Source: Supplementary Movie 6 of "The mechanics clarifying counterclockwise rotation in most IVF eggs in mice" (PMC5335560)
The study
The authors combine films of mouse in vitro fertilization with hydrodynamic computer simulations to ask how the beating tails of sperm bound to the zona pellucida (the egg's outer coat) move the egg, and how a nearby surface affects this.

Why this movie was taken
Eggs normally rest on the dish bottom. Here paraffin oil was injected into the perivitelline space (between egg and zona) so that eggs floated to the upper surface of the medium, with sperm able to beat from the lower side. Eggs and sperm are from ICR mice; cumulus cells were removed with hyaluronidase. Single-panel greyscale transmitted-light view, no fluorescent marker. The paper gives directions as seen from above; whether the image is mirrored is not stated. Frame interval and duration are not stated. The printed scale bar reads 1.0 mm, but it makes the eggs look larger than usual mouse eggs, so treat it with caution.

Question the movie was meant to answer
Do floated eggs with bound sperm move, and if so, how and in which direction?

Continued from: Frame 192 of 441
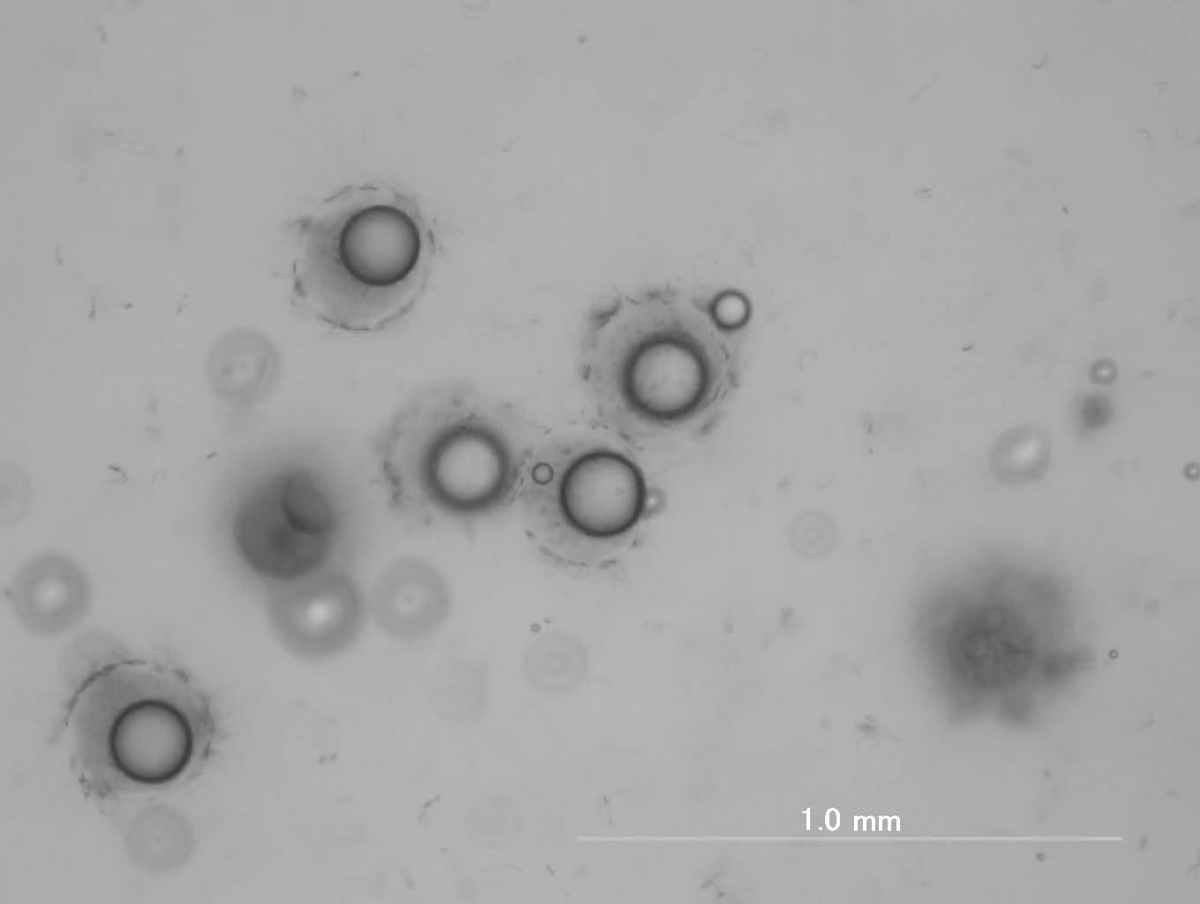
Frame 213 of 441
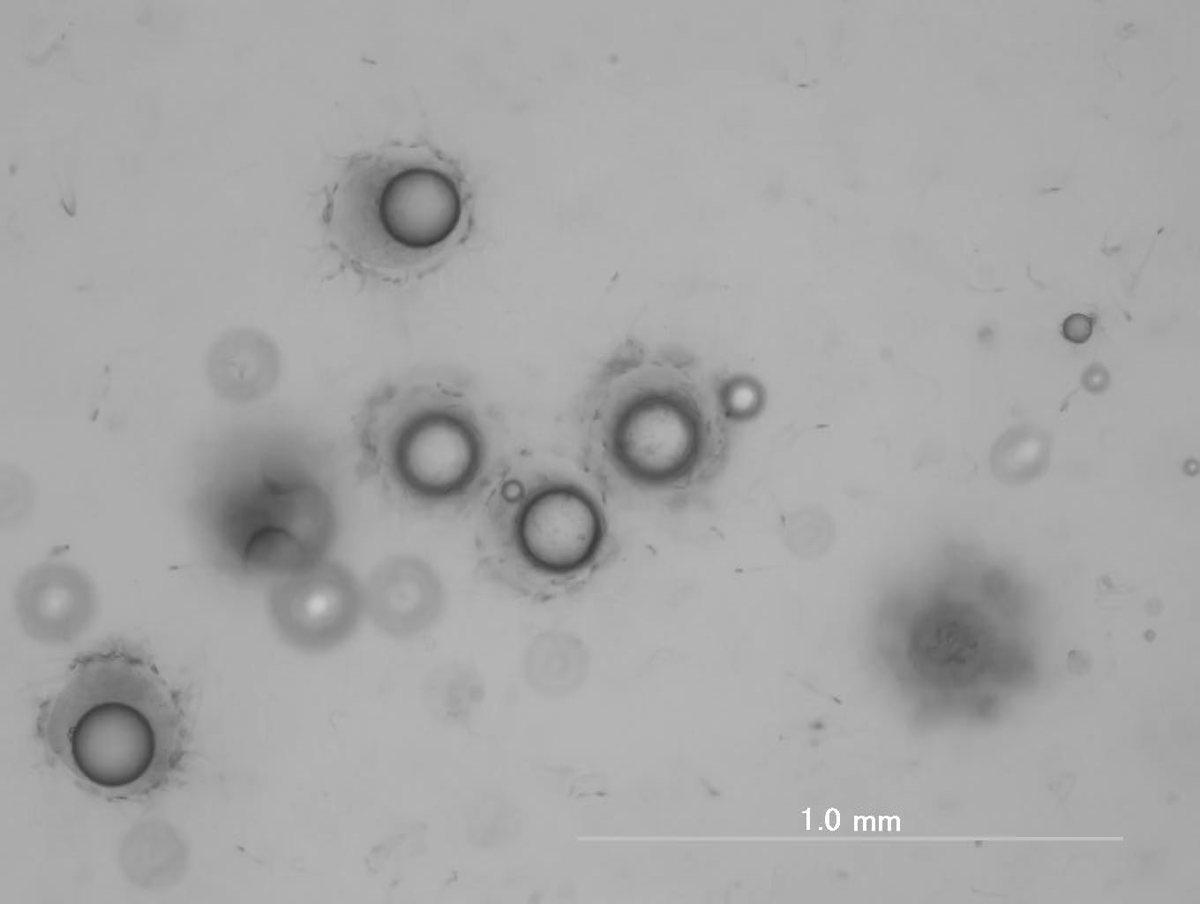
Bound sperm keep the raft turning clockwise in the image by about another 20 degrees. Its inter-egg lines and attached droplets agree within about 2 degrees, so the joins still transmit tail forces stiffly. Turning slows partway, but the near-stop that follows is a repeated image, and the next new image shows the raft about 6 degrees further on. The bias is therefore persistent, with no reversal.

The lowest egg turns roughly 40 to 45 degrees clockwise, its droplet and sperm-rich rim patches moving together. The lone egg that earlier notes called "middle", now uppermost, turns roughly 20 degrees, fairly evenly, while swimming farther from the lowest egg.

The defocused dark body stays unreadable for rotation. Its lens-like patch moves from one side of an overlapping stray oil drop to its underside, and a second patch appears opposite, so the drop bends the view of whatever lies behind it. Bright-centred drops beside it stay put. The shaggy egg shifts toward the raft, and its projecting lobe fades, perhaps by tilting. Elsewhere, a small round body fringed with material passes nearly stationary drops, possibly propelled by attached sperm.

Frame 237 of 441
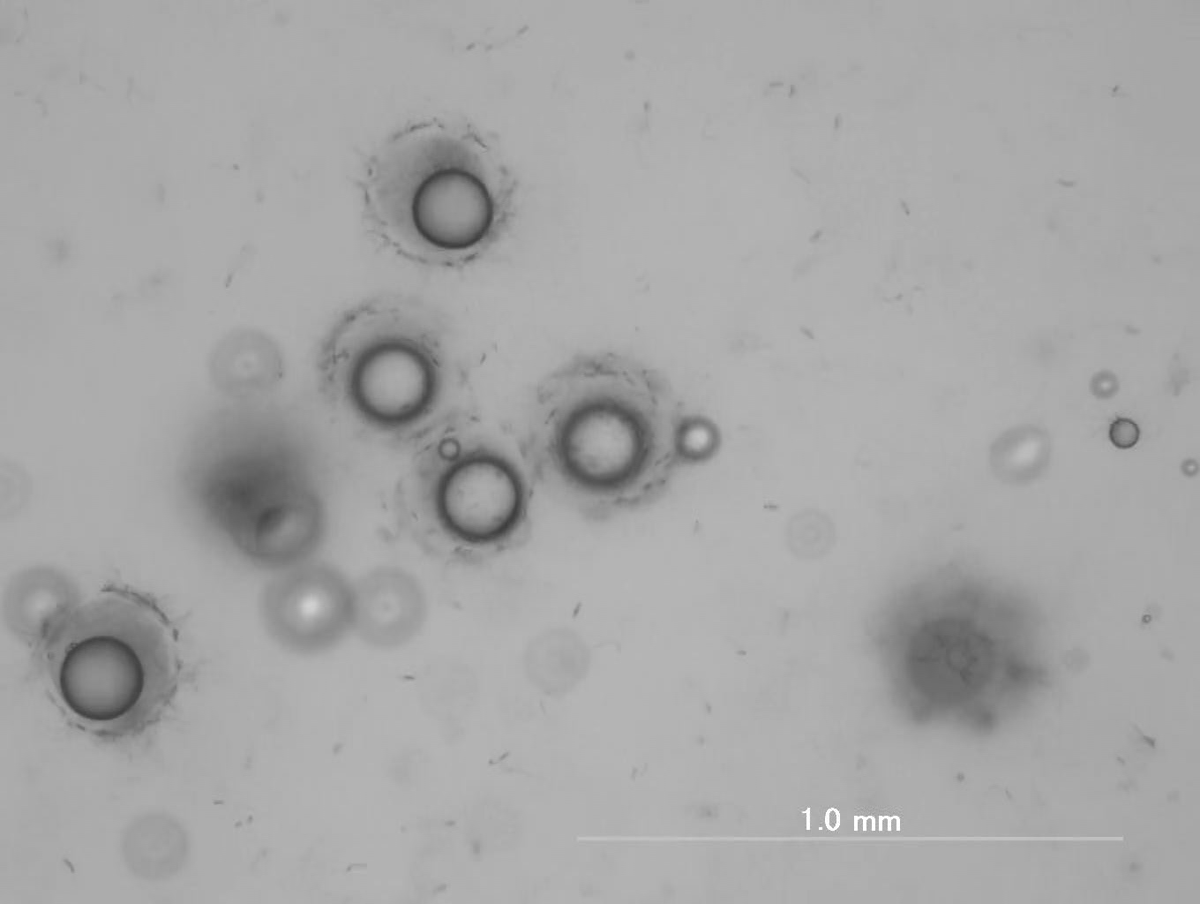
Bound sperm turn the linked raft clockwise in the image by another 19 to 22 degrees, and about two fifths of that comes in a late burst after a slower middle stretch. Spacing between its droplets hardly changes, so the joins still carry tail forces stiffly. The raft also travels toward the upper lone egg and the defocused dark body, but at a nearly even pace that does not surge with the turning. Torque can therefore rise without a matching rise in net push, perhaps because the tails that become active lie where their thrust twists the raft more than it drives it.

Both lone eggs keep the same sense. The upper egg turns nearly 60 degrees, its droplet passing from beside to below centre while the pale body moves round to the top. The lowest turns roughly 25 to 30 degrees, with droplet and sperm-rich rim shifting together. It advances over a bright-centred drop that yields only late, suggesting local displacement rather than general flow.

In the defocused body, the lens-like patches keep changing place within the overlapping oil drop and give no direction. The shaggy egg shows no clear turn.

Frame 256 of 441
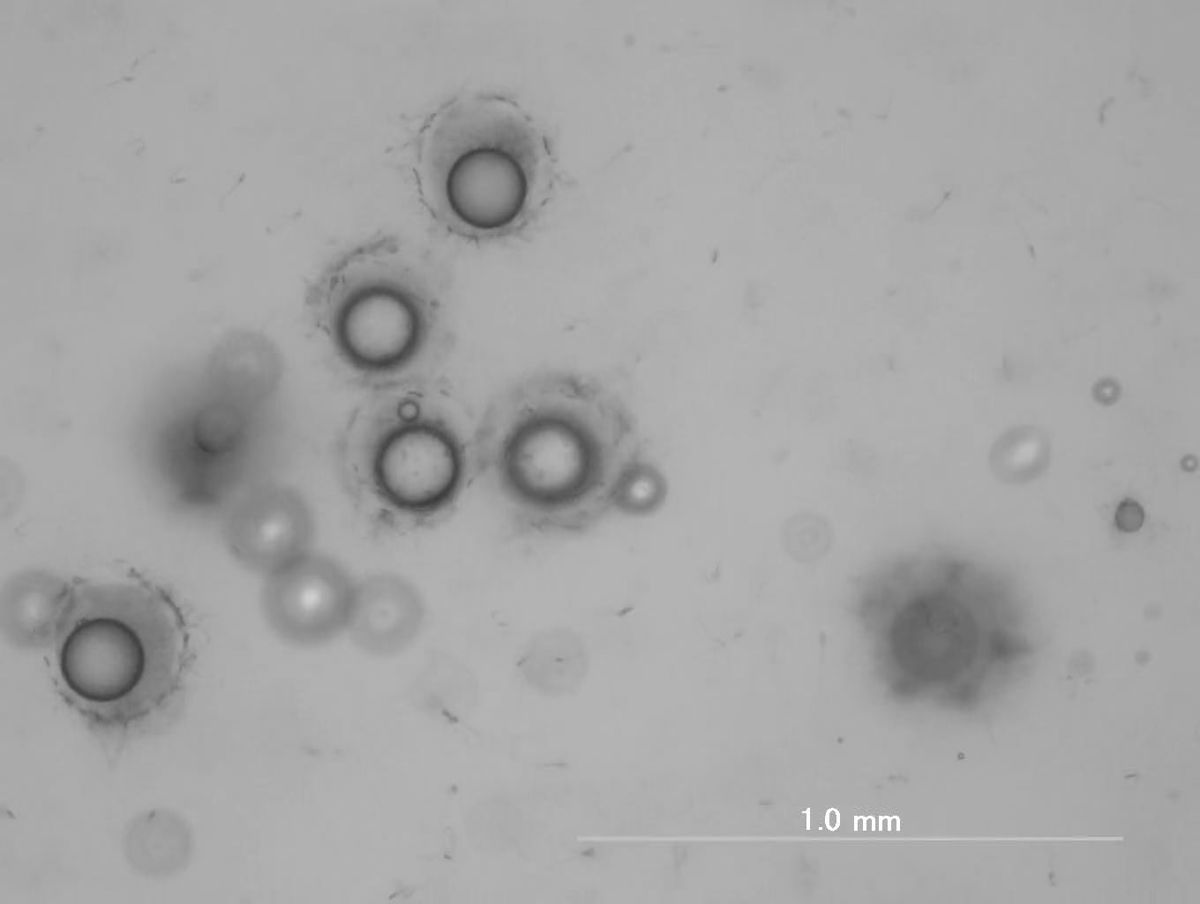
Bound sperm turn the raft clockwise in the image by another 20 to 22 degrees while carrying it toward the defocused dark body. Inter-egg lines and the far egg's attached drop agree to within a few degrees, so the joins still transmit tail forces stiffly. The apparent stall early on is a repeated image followed by a jump in both angle and position, so the raft kept moving through it; the readable stretches show a fairly even turn. Thrust therefore need not have stopped and restarted.

Both lone eggs keep the same sense. The upper egg turns perhaps 30 to 40 degrees, droplet to the underside and pale body to the top, while moving away from the raft. The lowest egg slows to perhaps 10 to 15 degrees, judged from the sperm-rich arc on its rim.

The dark body moves off an overlapping bright-centred drop. A separate small round outline now shows against it, probably a small droplet belonging to it, but its rotation is unreadable. Neighbouring drops hardly move, so sperm may propel the dark body too. The shaggy egg shifts without clear rotation.

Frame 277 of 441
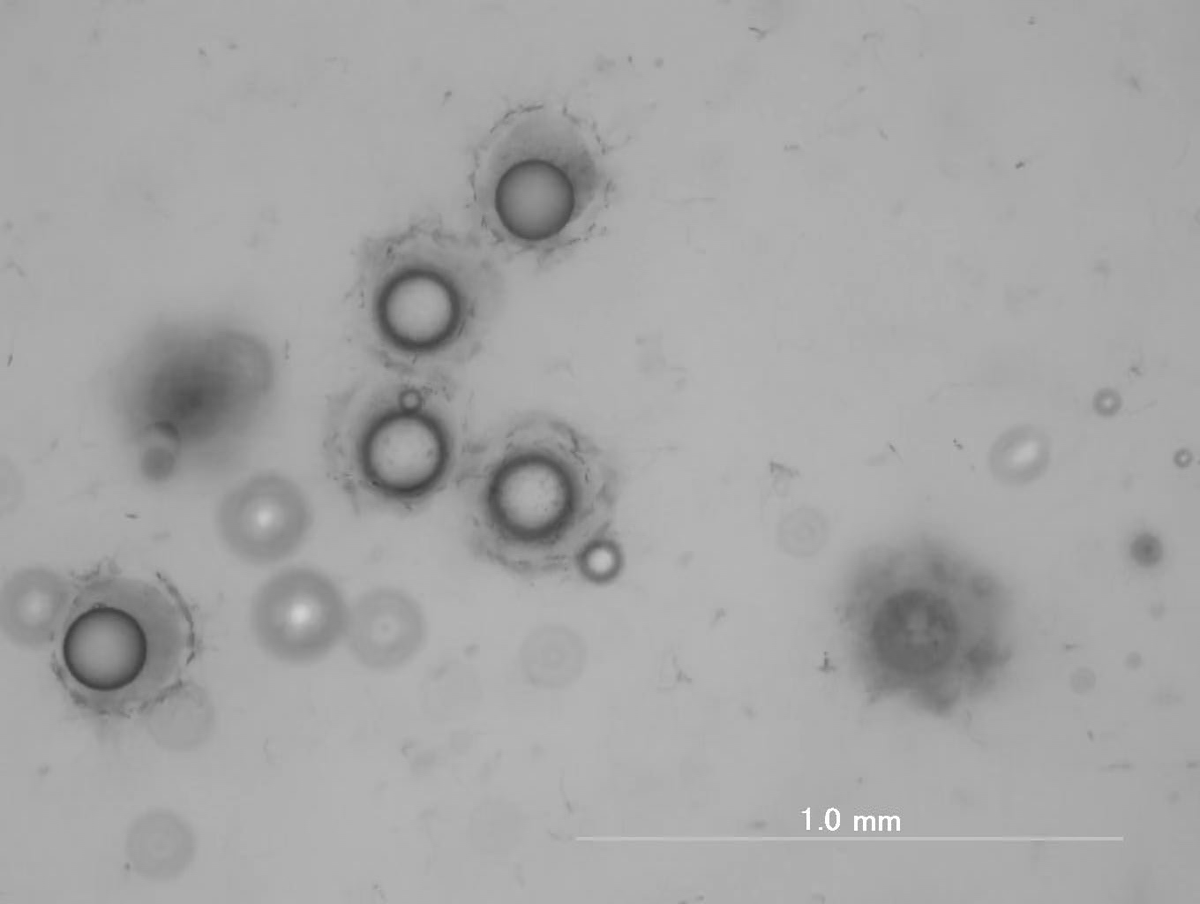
Bound sperm turn the raft clockwise in the image by another 21 to 22 degrees, but almost on the spot: its centre drifts a little and returns. In the previous intervals the raft travelled while it turned. Here torque persists while net push largely cancels, so the two need not rise and fall together; probably this depends on how active tails are arranged around the raft. Brief halts in this stretch are repeated images, and the turn shows no reversal. The middle egg's small droplet turns less, about 13 to 16 degrees, perhaps because it shifts or that egg tilts.

The upper lone egg turns roughly 25 degrees clockwise, droplet and pale body swinging together. It travels sideways while the raft's first egg swings up, so their sperm-fringed zonae nearly meet. The lowest egg turns perhaps 20 degrees, its upper sperm cluster and rim arc moving round together.

In the defocused body, the small round outline shifts across to one edge, and by the end two small drops lie together there. Their moves relative to the blurred body are too irregular to read as rotation, and a pale stray drop it passes stays put. The shaggy egg's lobes again hint at slight clockwise turning.

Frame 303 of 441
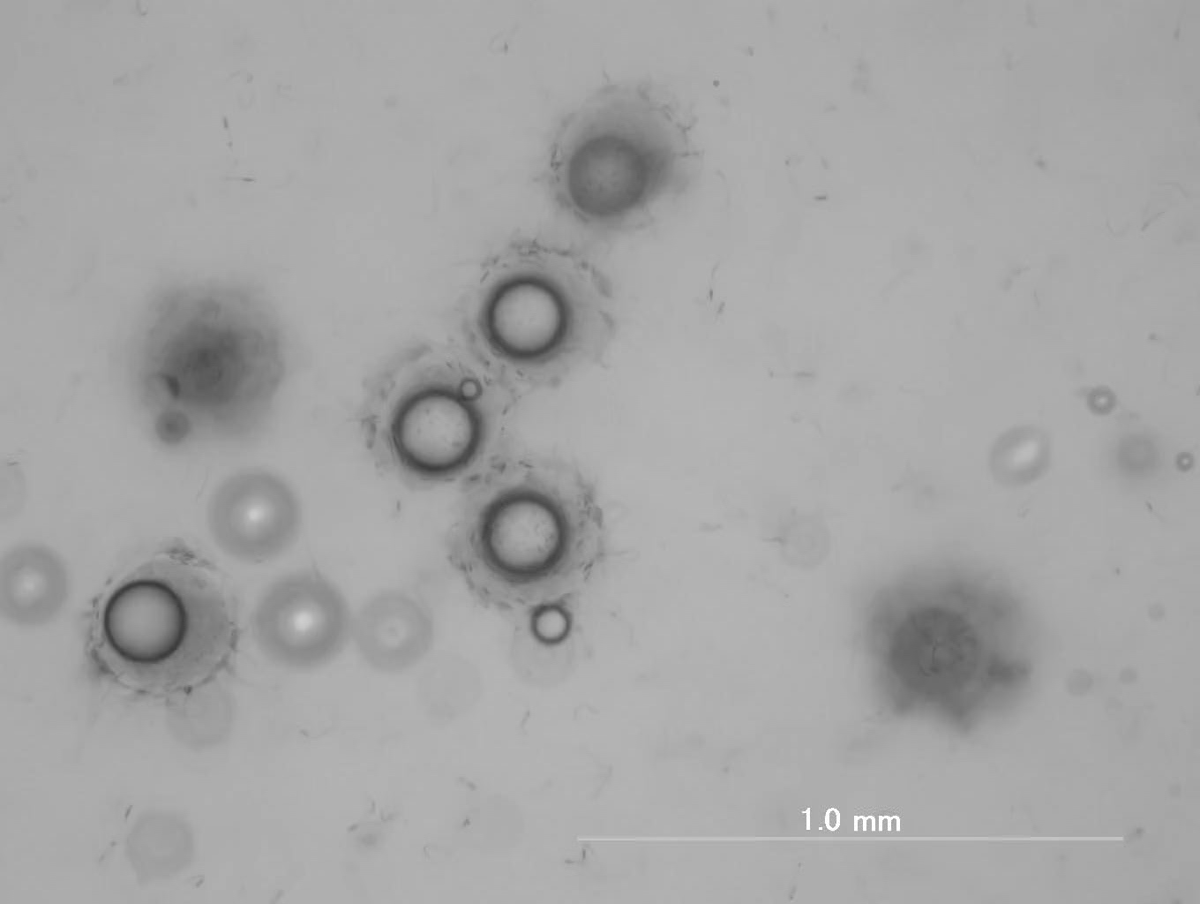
Bound sperm now turn the linked raft clockwise in the image by about 30 to 32 degrees, among its larger gains, quickening after a slow start and never pausing. Both inter-egg lines, the far egg's attached drop and the middle egg's small droplet agree within about 3 degrees, so the joins still transmit tail forces stiffly and that droplet's earlier lag did not continue. Net push returns too: the raft travels away from the defocused dark body, probably because active tails balance less completely around it.

The raft's first egg swings close to the upper lone egg, which then moves off and blurs, perhaps pushed out of the focal plane or tilted by contact or local flow. Its turn, roughly 15 to 20 degrees clockwise, is uncertain. The lowest egg turns about 40 degrees, droplet and sperm-rich rim broadly together, leaving a neighbouring drop behind.

The dark body and its small edge droplet shift together without rotating; the shaggy egg drifts without clear rotation.

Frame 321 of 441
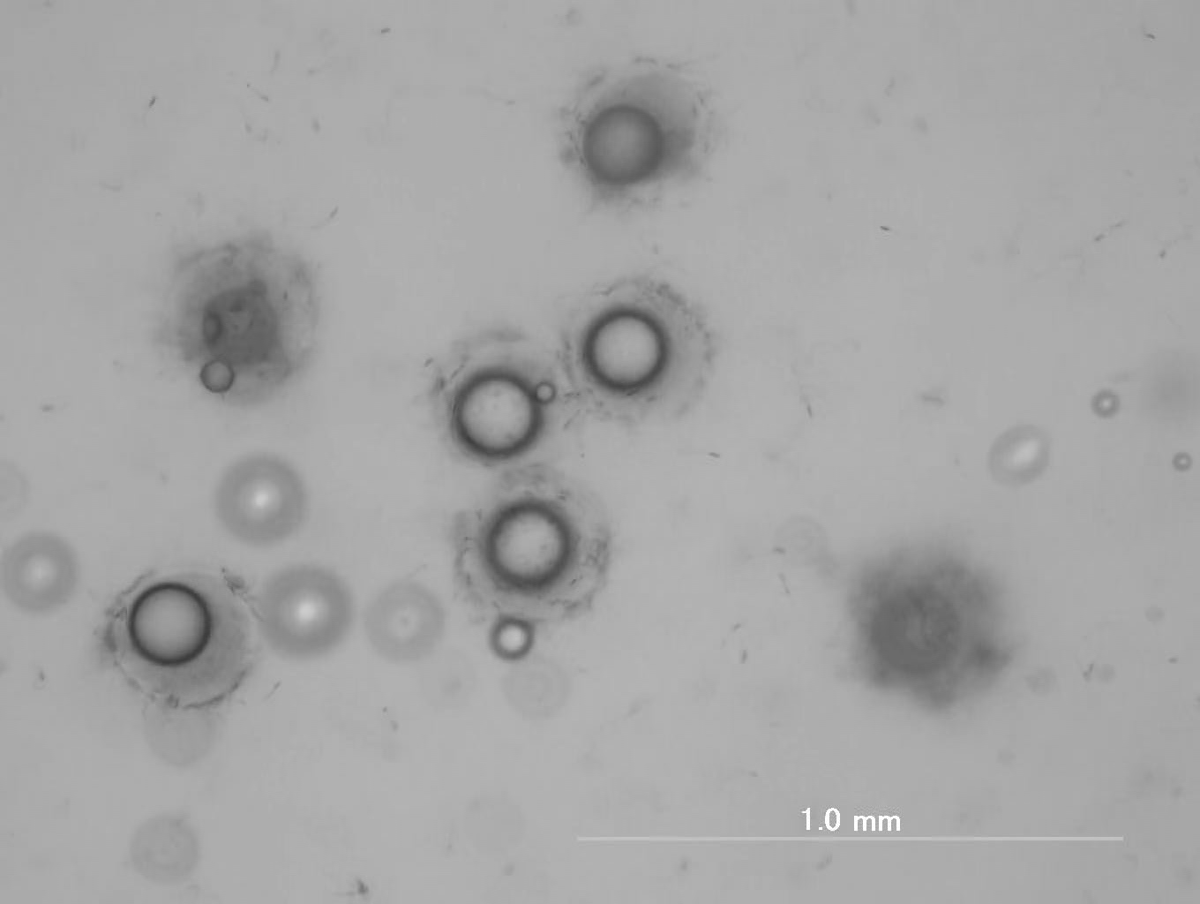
Bound sperm turn the linked raft clockwise in the image by another 25 to 27 degrees. About two thirds of this comes in the first half, then turning slows; a brief complete halt within the slower part is only a repeated image. Both inter-egg lines, the far egg's attached drop and the middle egg's small droplet agree within about 2 degrees, so the joins still act stiffly. The raft also travels toward the shaggy egg, so push and torque are both unbalanced again.

Its first egg swings away from the upper lone egg, and their gap widens. That egg keeps moving off and its droplet sharpens, but it turns perhaps only 10 to 15 degrees. The lowest egg turns roughly 25 degrees clockwise, its droplet and sperm-rich rim patches shifting together.

The dark body rises or tilts into focus late, revealing a pale coat with a fringed edge around a dense centre. This makes an egg inside its zona more likely. It travels with its edge droplet but without clear rotation, so moving need not mean spinning. The shaggy egg likewise drifts without turning.

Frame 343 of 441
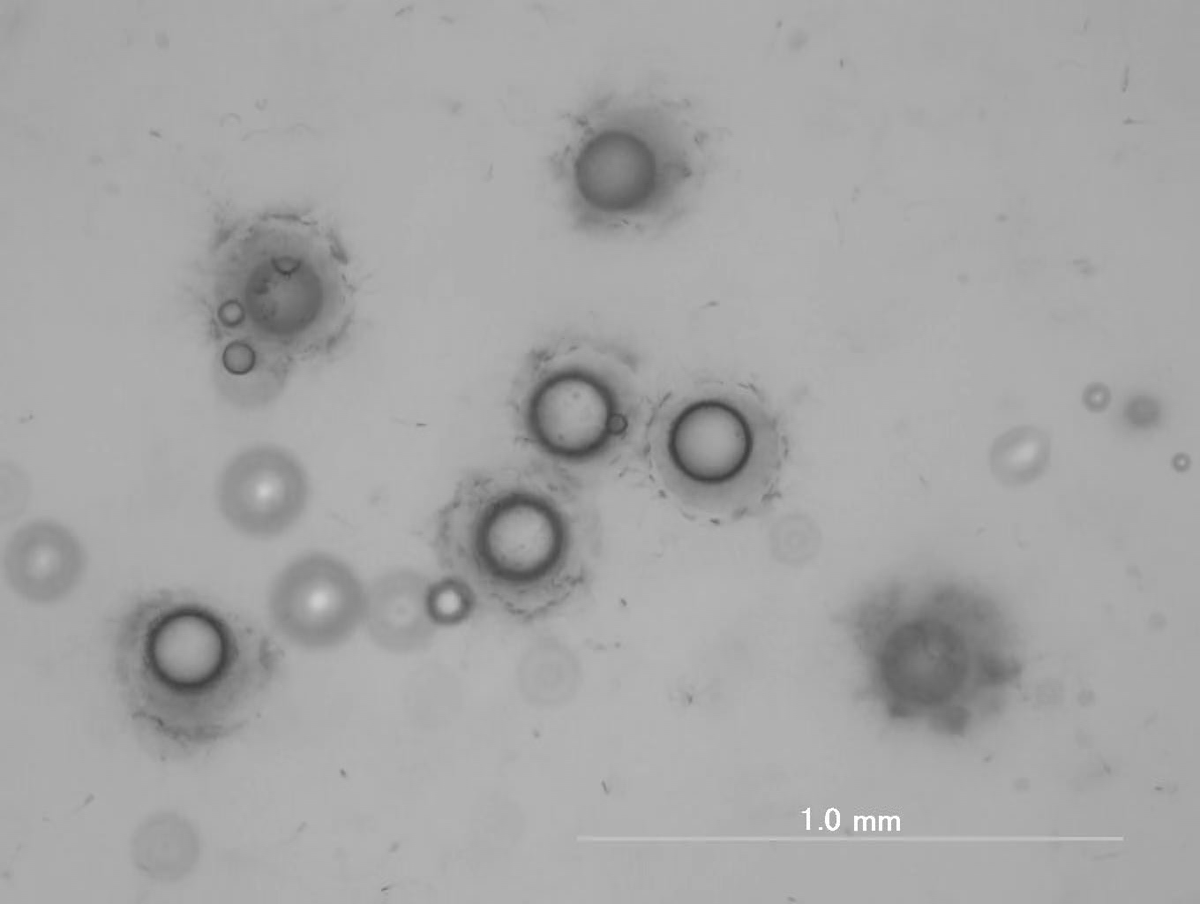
Bound sperm give the linked raft its largest turn yet, 35 to 40 degrees clockwise in the image, without reversal. Repeated images interrupt the second half, each followed by a jump forward, so finer changes of pace cannot be read. Both inter-egg lines and the middle egg's small droplet agree within about 2 degrees, while the far egg's attached drop gains slightly more. In the first egg, the pale body swings from beside the oil to below it, so egg contents turn with the raft. The raft also travels toward the shaggy egg as stray drops barely move, so net push again accompanies torque.

The lowest egg turns perhaps 30 to 45 degrees clockwise, judged mainly from a sperm-rich rim patch. The upper egg shifts toward the raft with little turning.

The former dark body now shows a distinct sperm-fringed zona, firmly identifying an egg; its dense round centre is probably mainly defocused oil. A small profile emerges along the oil's edge, perhaps through tilting, but nearby droplets show no consistent in-plane rotation. The shaggy egg drifts without clear turning.

